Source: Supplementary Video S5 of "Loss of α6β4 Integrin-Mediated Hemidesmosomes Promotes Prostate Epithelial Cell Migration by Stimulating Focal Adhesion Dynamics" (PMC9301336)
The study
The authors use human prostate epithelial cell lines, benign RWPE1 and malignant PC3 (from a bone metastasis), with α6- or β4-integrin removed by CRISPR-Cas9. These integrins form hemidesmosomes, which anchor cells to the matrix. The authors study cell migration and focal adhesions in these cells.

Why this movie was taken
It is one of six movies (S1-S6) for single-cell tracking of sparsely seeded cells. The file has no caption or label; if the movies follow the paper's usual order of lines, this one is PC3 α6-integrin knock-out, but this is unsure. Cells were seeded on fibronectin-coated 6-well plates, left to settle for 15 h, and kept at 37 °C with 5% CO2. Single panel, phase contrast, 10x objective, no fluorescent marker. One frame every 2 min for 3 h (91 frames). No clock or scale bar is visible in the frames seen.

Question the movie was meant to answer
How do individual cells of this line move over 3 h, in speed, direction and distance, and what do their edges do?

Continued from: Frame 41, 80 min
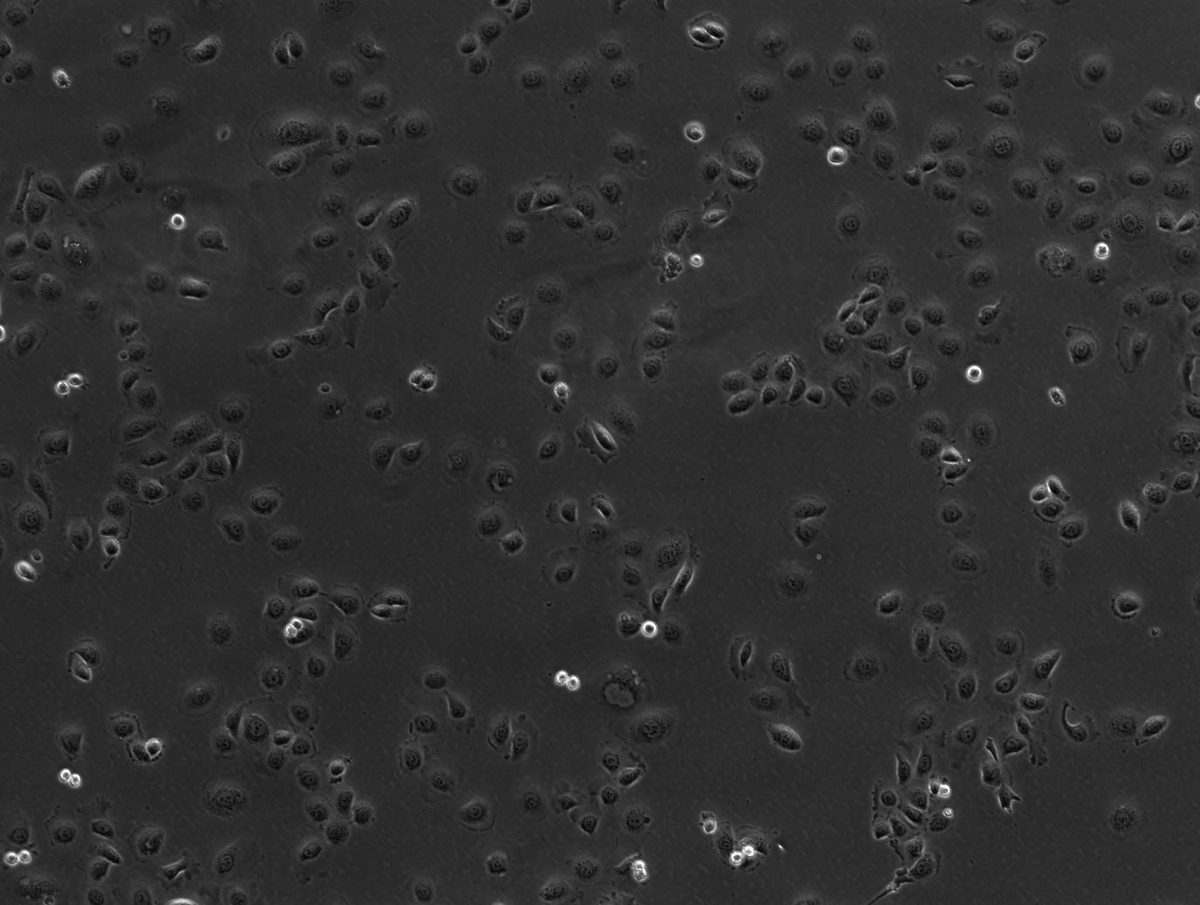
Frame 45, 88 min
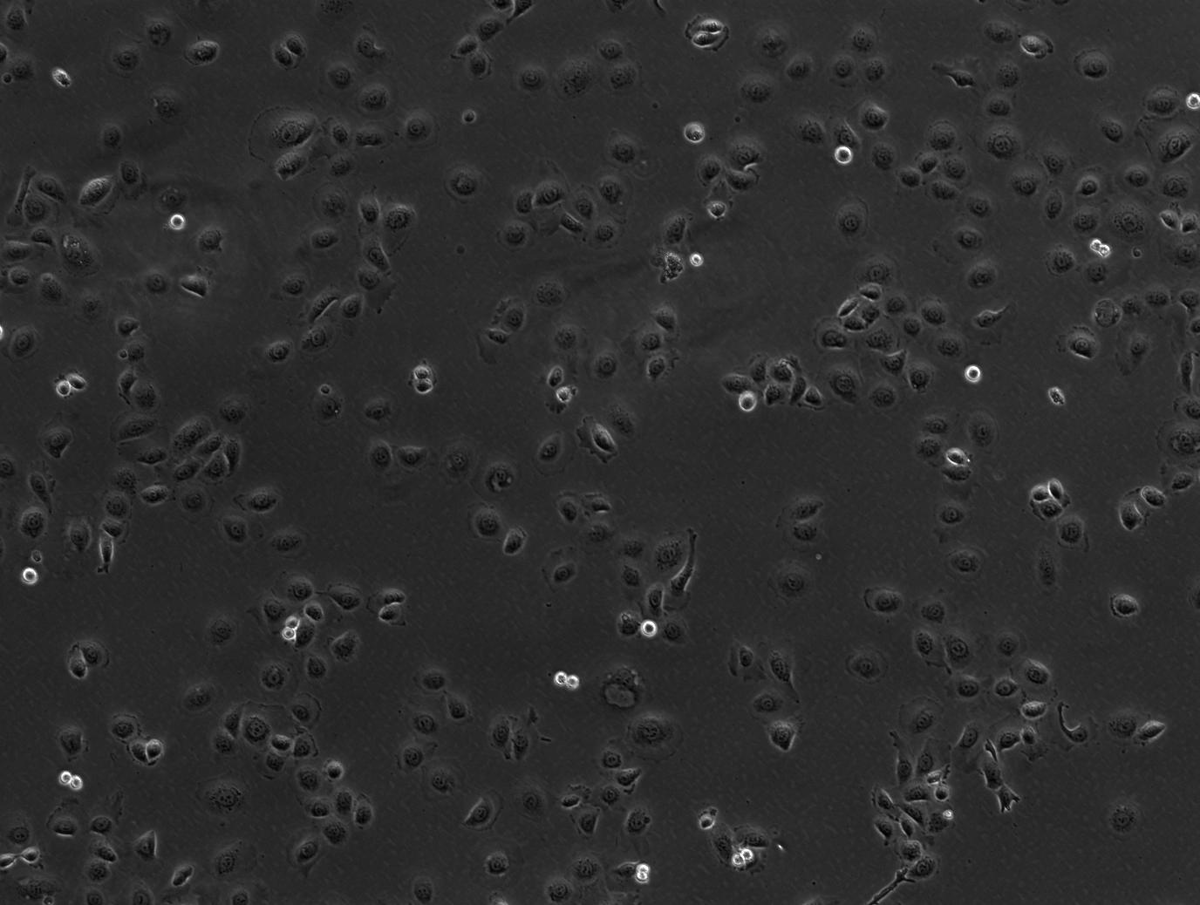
Another sphere, in the upper right, probably divides: it elongates by 84 min and is pinched into two small lobes by 86–88 min, as a contracting actomyosin ring would do. The lobes are uneven, so blebbing in a dying cell is not excluded until they respread. In the lower-left corner, the daughters that separated by 70 min have dimmed and stretched into thin, pointed shapes by 88 min, fitting renewed adhesion to fibronectin within about 18 min.

Entry into rounding continues: a flat cell at the edge of the compact cluster beside the large island becomes a sphere between 82 and 88 min, and an oval near the left edge also tightens. The sphere in the lower-central cluster is still single.

One right-hand cell that had spread a ragged lamella withdraws much of it while its body barely moves, so that protrusion gained no lasting ground. The granular cell breaks free by 84 min and glides away, leaving its neighbour flat and attached, which supports a weak, temporary snag rather than firm adhesion.

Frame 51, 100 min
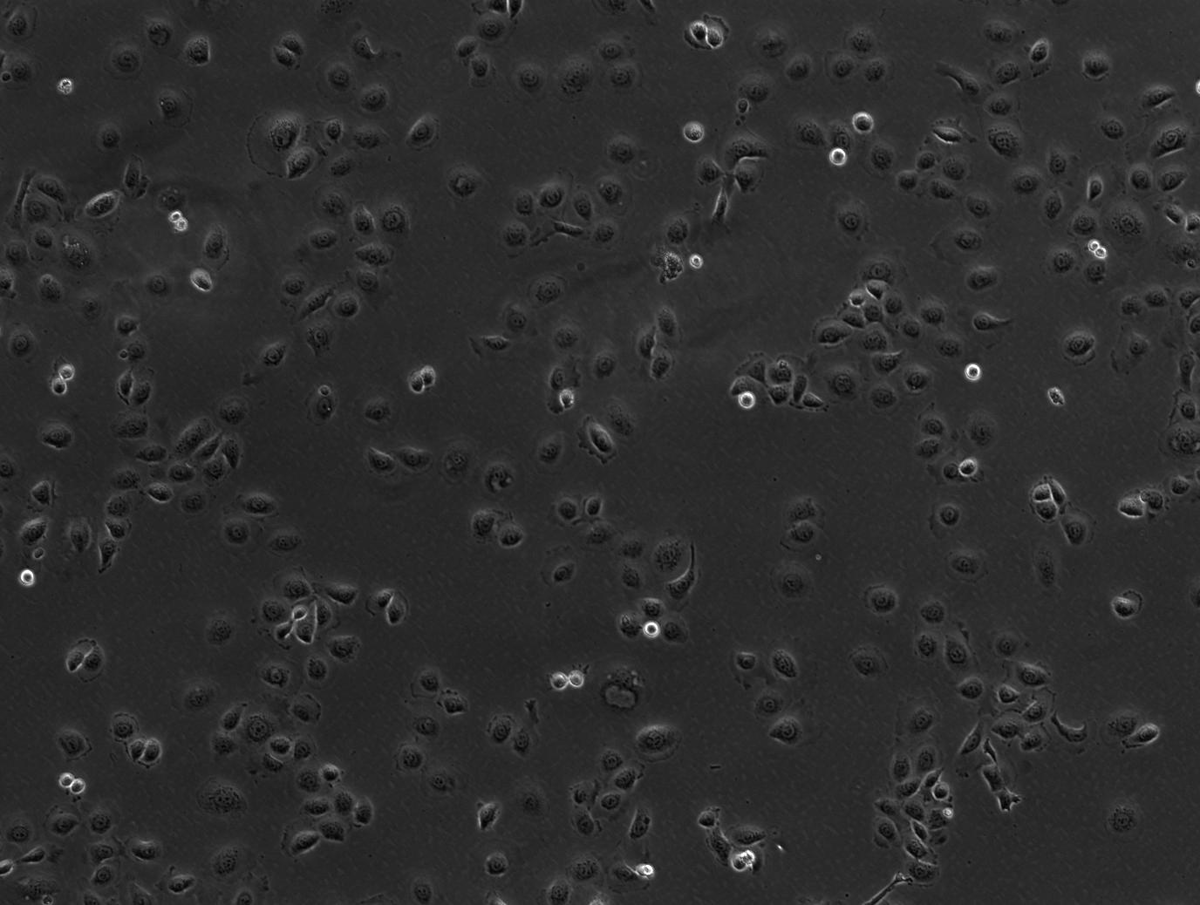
Division, mitotic rounding and respreading continue side by side, while the attached cells still travel little. A single sphere in the upper left elongates at about 90-92 min and is two touching lobes by 94 min, again fitting cytokinesis that takes only minutes. The uneven pair in the upper right now shows two similar, still-joined lobes, which favours division over blebbing, though neither has respread.

A flat cell near the upper right becomes a bright sphere over about 10 min, and an upper-left oval also rounds up, probably as cortical tension rises and adhesions are released. Several older spheres, including the one at the island's right margin, remain single.

Daughters in the lower-left cluster, divided by about 68 min, lose much of their refractility and flatten, while the lower-central pair puts out its first small protrusions. In the upper centre, a rounded cell stretches into a spindle by 94 min, probably by regaining traction. The granular cell keeps drifting and leaves the field by about 96 min.

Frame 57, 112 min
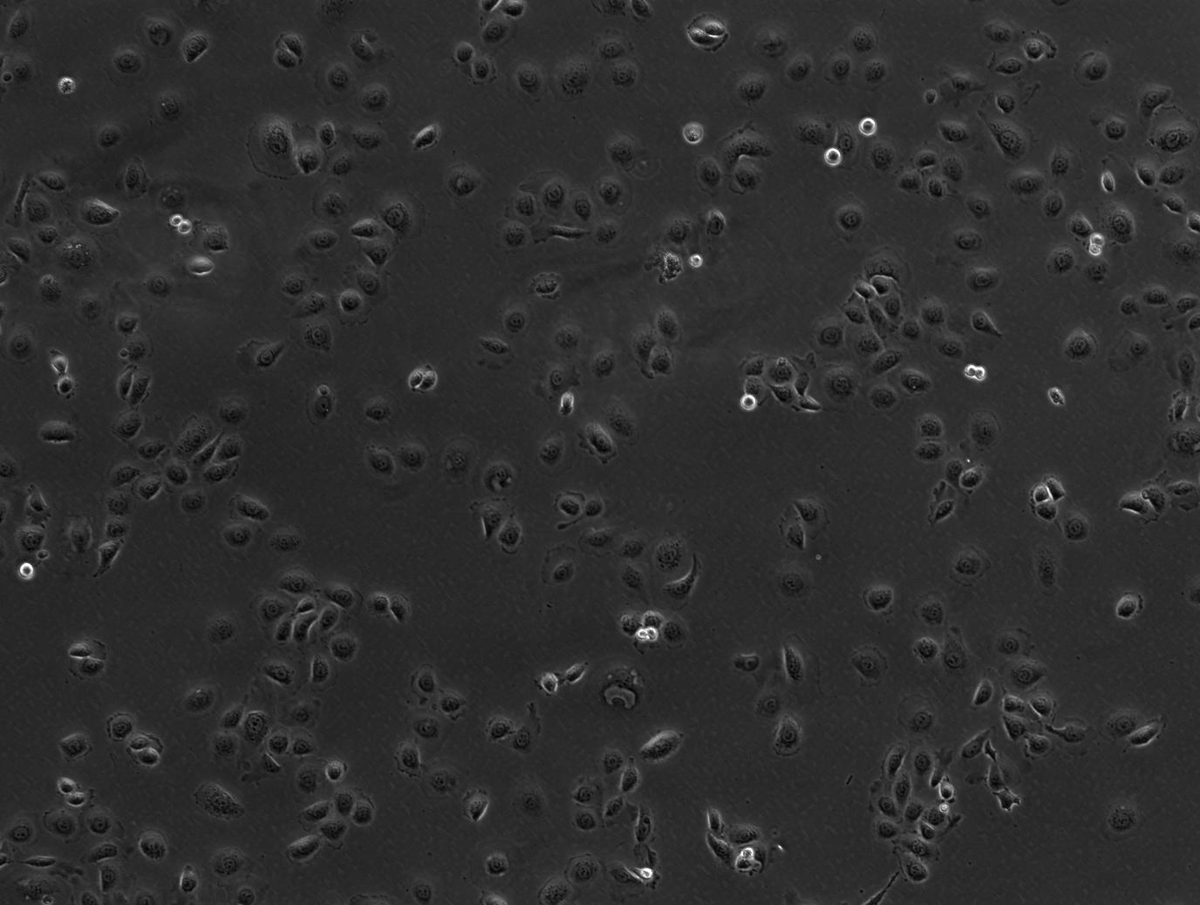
Rounding is still leading to cytokinesis, but a bright, compact shape can also be a failed attempt at readhesion. A single sphere in a lower-central cluster widens at 104 min and is two lobes by 106 min. The isolated sphere just beyond the large island's right side elongates and splits by 110-112 min; it is the cell that rounded by 60 min, so its rounded phase lasted about 50 min, close to the earlier example. The cell that rounded by 88 min at the margin of the compact cluster beside the island is still a single sphere. By contrast, the late sister born below the island, which had pulled back into a bright, rounded shape by about 92 min, dims and flattens again by 112 min without dividing, as contraction followed by renewed adhesion would look.

The lower-central sisters diverge: one stretches into a pointed shape by about 104 min, while the other stays brighter and compact, again suggesting unequal timing of readhesion. In the upper centre, the spindle cell shortens abruptly by 110 min, probably releasing one end under myosin tension. This shifts its body slightly; most other attached cells mainly reshape in place.

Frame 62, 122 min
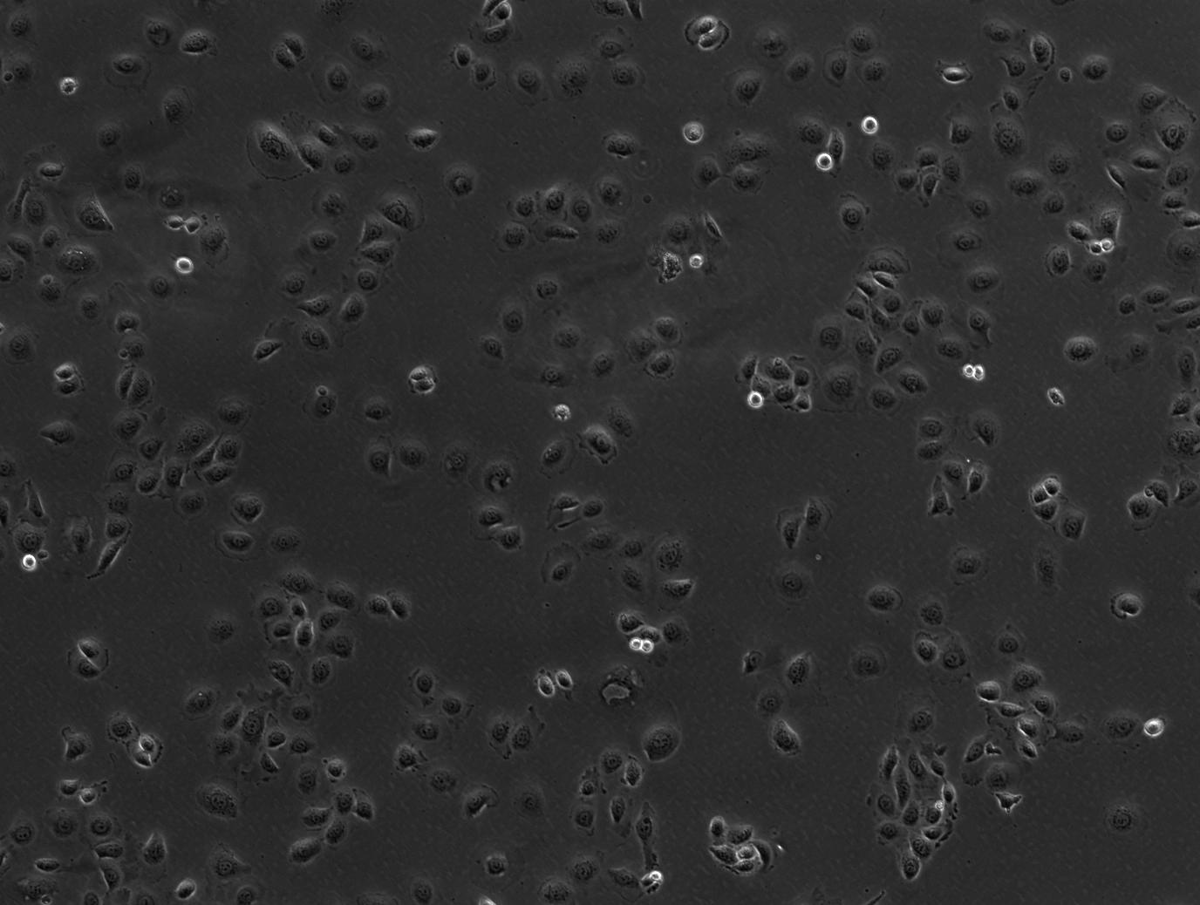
Rounding and respreading dominate this interval, with no clear new cytokinesis. An oval at the upper left becomes a compact sphere by about 118 min, and an elongated cell toward the lower right pulls in its pointed end and is a bright oval by 120-122 min. Both fit mitotic entry, but shape alone cannot establish it until they divide. The two older spheres in the upper right are still single, as is the one beside the large island.

Readhesion is reversible. The lower-central sister that had stretched into a pointed shape shortens by about 118 min, leaving both sisters compact again. Its new adhesions were probably too weak to resist myosin tension. The upper-left daughters born at 94 min lose brightness and begin to flatten, about 28 min after dividing, whereas the pair that split by 112 min remains refractile.

A crescent-shaped cell above the lower-central cluster withdraws its long tail and becomes compact, probably by releasing its adhesions there. Its body gains little ground, and most spread cells still reshape in place.

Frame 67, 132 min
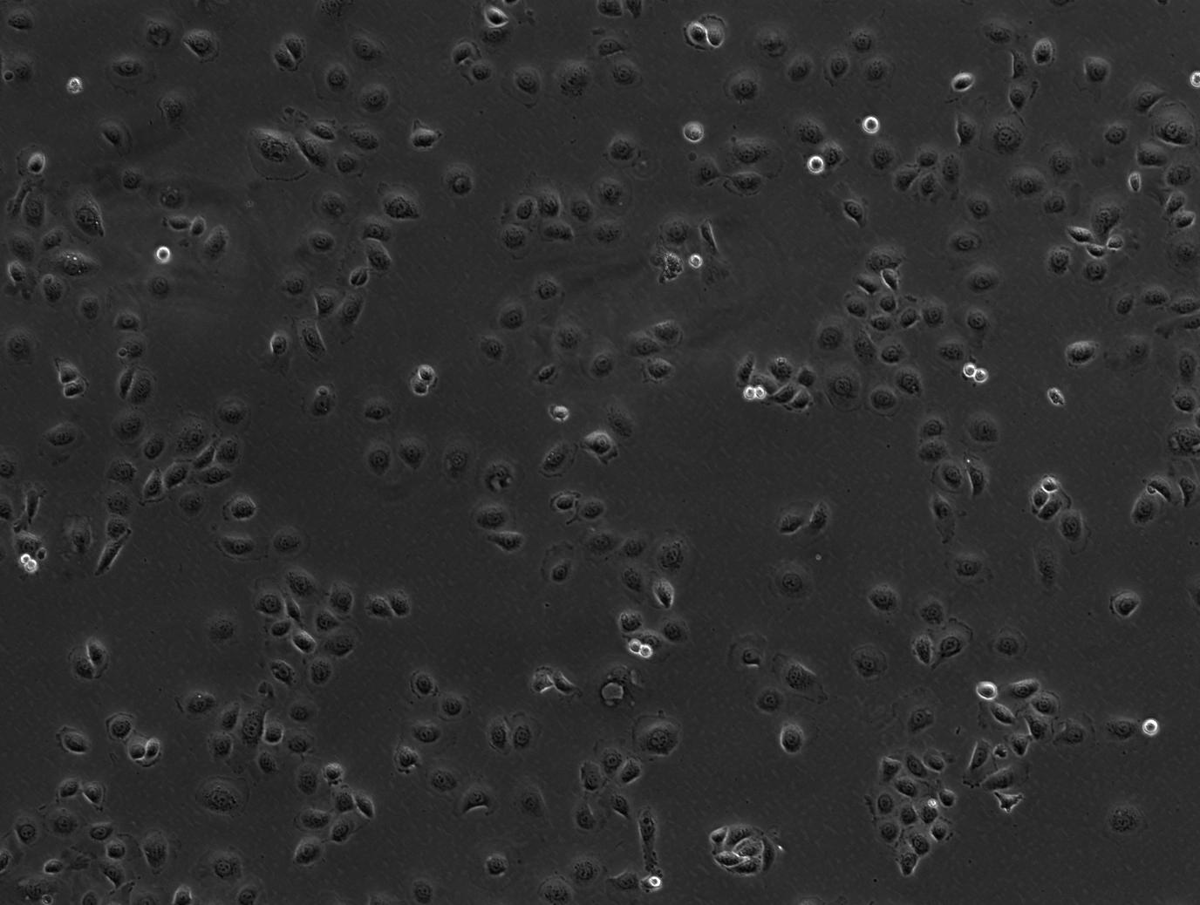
Two more spheres complete cytokinesis, so rounding in this population often does lead to division. The sphere near the left edge lengthens at 128 min and is two touching lobes by 130 min. The one at the margin of the compact cluster beside the large island lengthens at 126 min and splits by 128 min. It had stayed refractile and single since rounding up by 88 min, so its rounded phase lasted about 40 min.

Readhesion advances in older daughters. In the upper right, the uneven pair gives way to thin, pointed cells by 126 min as its bright lobes flatten, so both were living daughters and the earlier event was division, not blebbing. The lower-central sisters stretch flat again after their earlier retraction, while pairs born at 106-112 min remain refractile.

In the left half, a cell with a long curved tail pulls it in by 130 min and becomes compact, probably by myosin-driven release of its rear. Its body moves less than a cell length. The upper-left sphere shifts about one diameter without a lamella, probably drifting.

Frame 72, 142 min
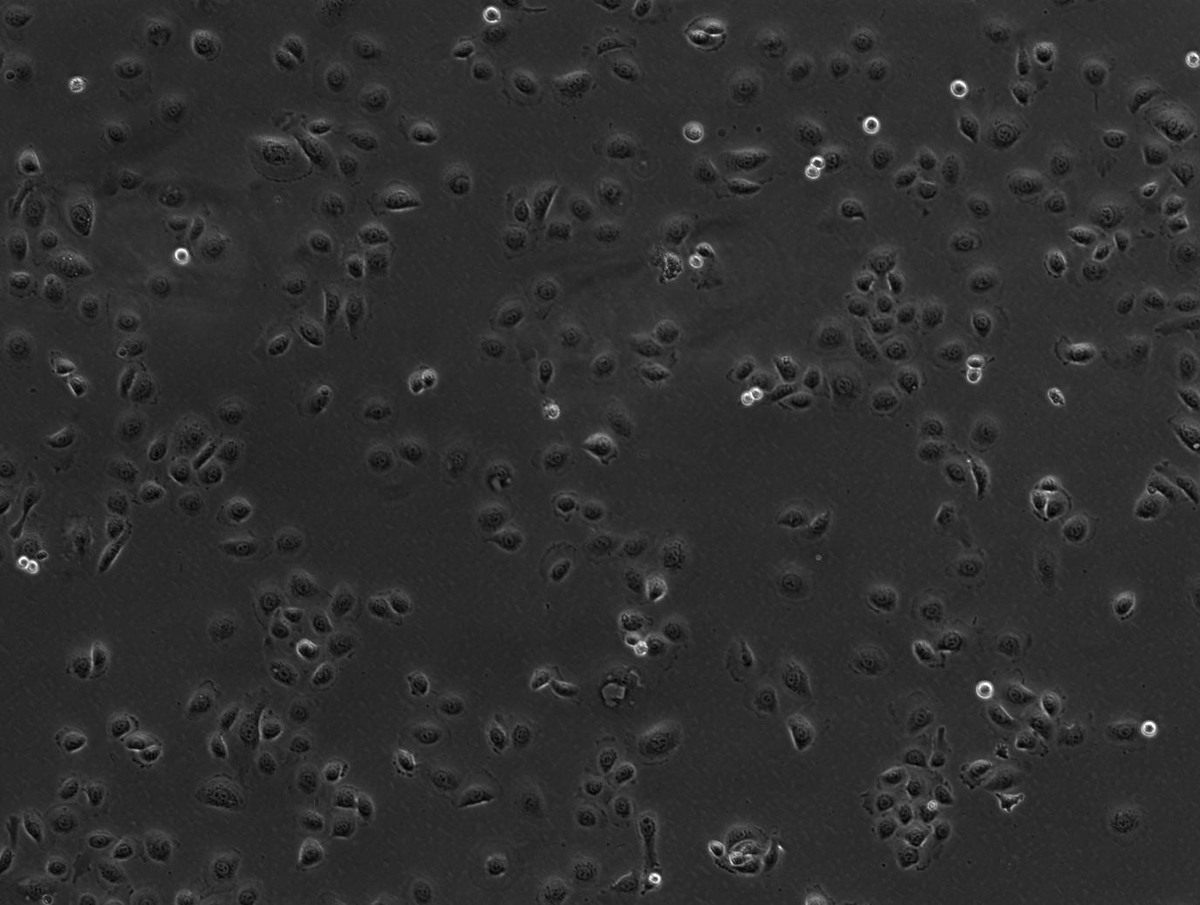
One of the two older spheres in the upper right now completes cytokinesis: it lengthens at about 138 min and is two touching lobes by 140-142 min, while its neighbour stays single and bright. Rounding also continues. An oval near the upper right corner and another above the compact right-hand cluster each tighten into a sphere, fitting mitotic entry but still unproven.

Daughters differ in how far they have regained traction. A pair near the left edge flattens and stretches apart, probably crawling off each other as new adhesions hold. The pair that split by 112 min is still refractile after 30 min and swivels as a unit, suggesting weak attachment.

Spread cells keep making short-lived protrusions. In the left-central cluster, one cell pushes a broad lamella outward by 136-138 min and largely withdraws it by 142 min; another above it does much the same. Neither nucleus follows far, so protrusion still lacks lasting support. The upper-left sphere shifts another diameter without a lamella, still probably drifting.

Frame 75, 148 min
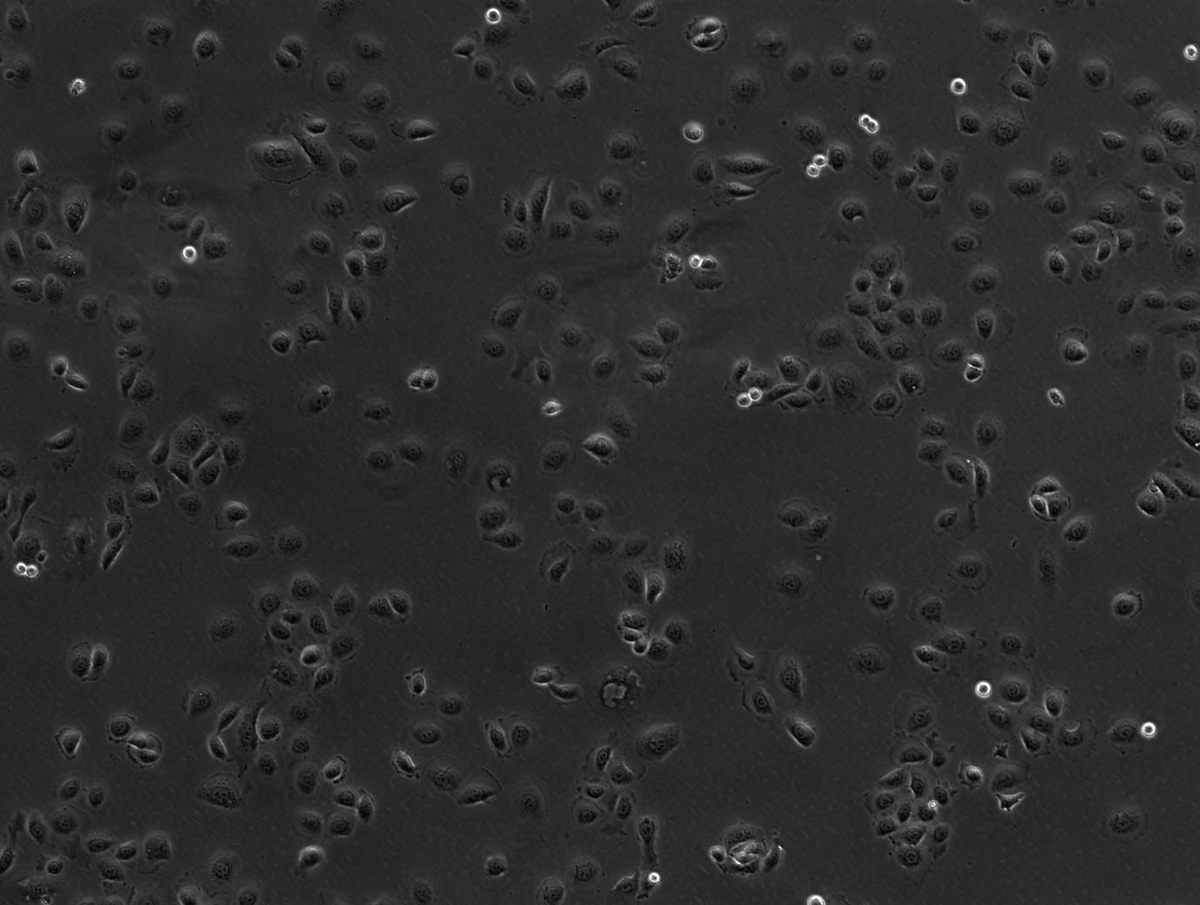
The remaining older sphere in the upper right now divides: it stays single through 144 min, lengthens at 146 min and is pinched into two touching lobes by 148 min. Like its neighbour, it spent far longer rounded than in cytokinesis, which strengthens the reading of these spheres as mitotic cells. Other spheres, including one above the compact right-hand cluster, remain single.

Older daughters are regaining traction at different rates. The pair born by 106 min in the lower-central cluster loses its bright rims and flattens about 40 min after dividing, probably as new adhesions on fibronectin hold. The pair from 110-112 min only begins to broaden.

Beside the compact right-hand cluster, a spread cell pulls in its ragged lamella from 144 min and becomes a bright oval, either contracting or entering mitosis. Another right-hand cell shortens from elongated to compact. Both show contraction exceeding adhesion, and most attached cells still gain little ground.

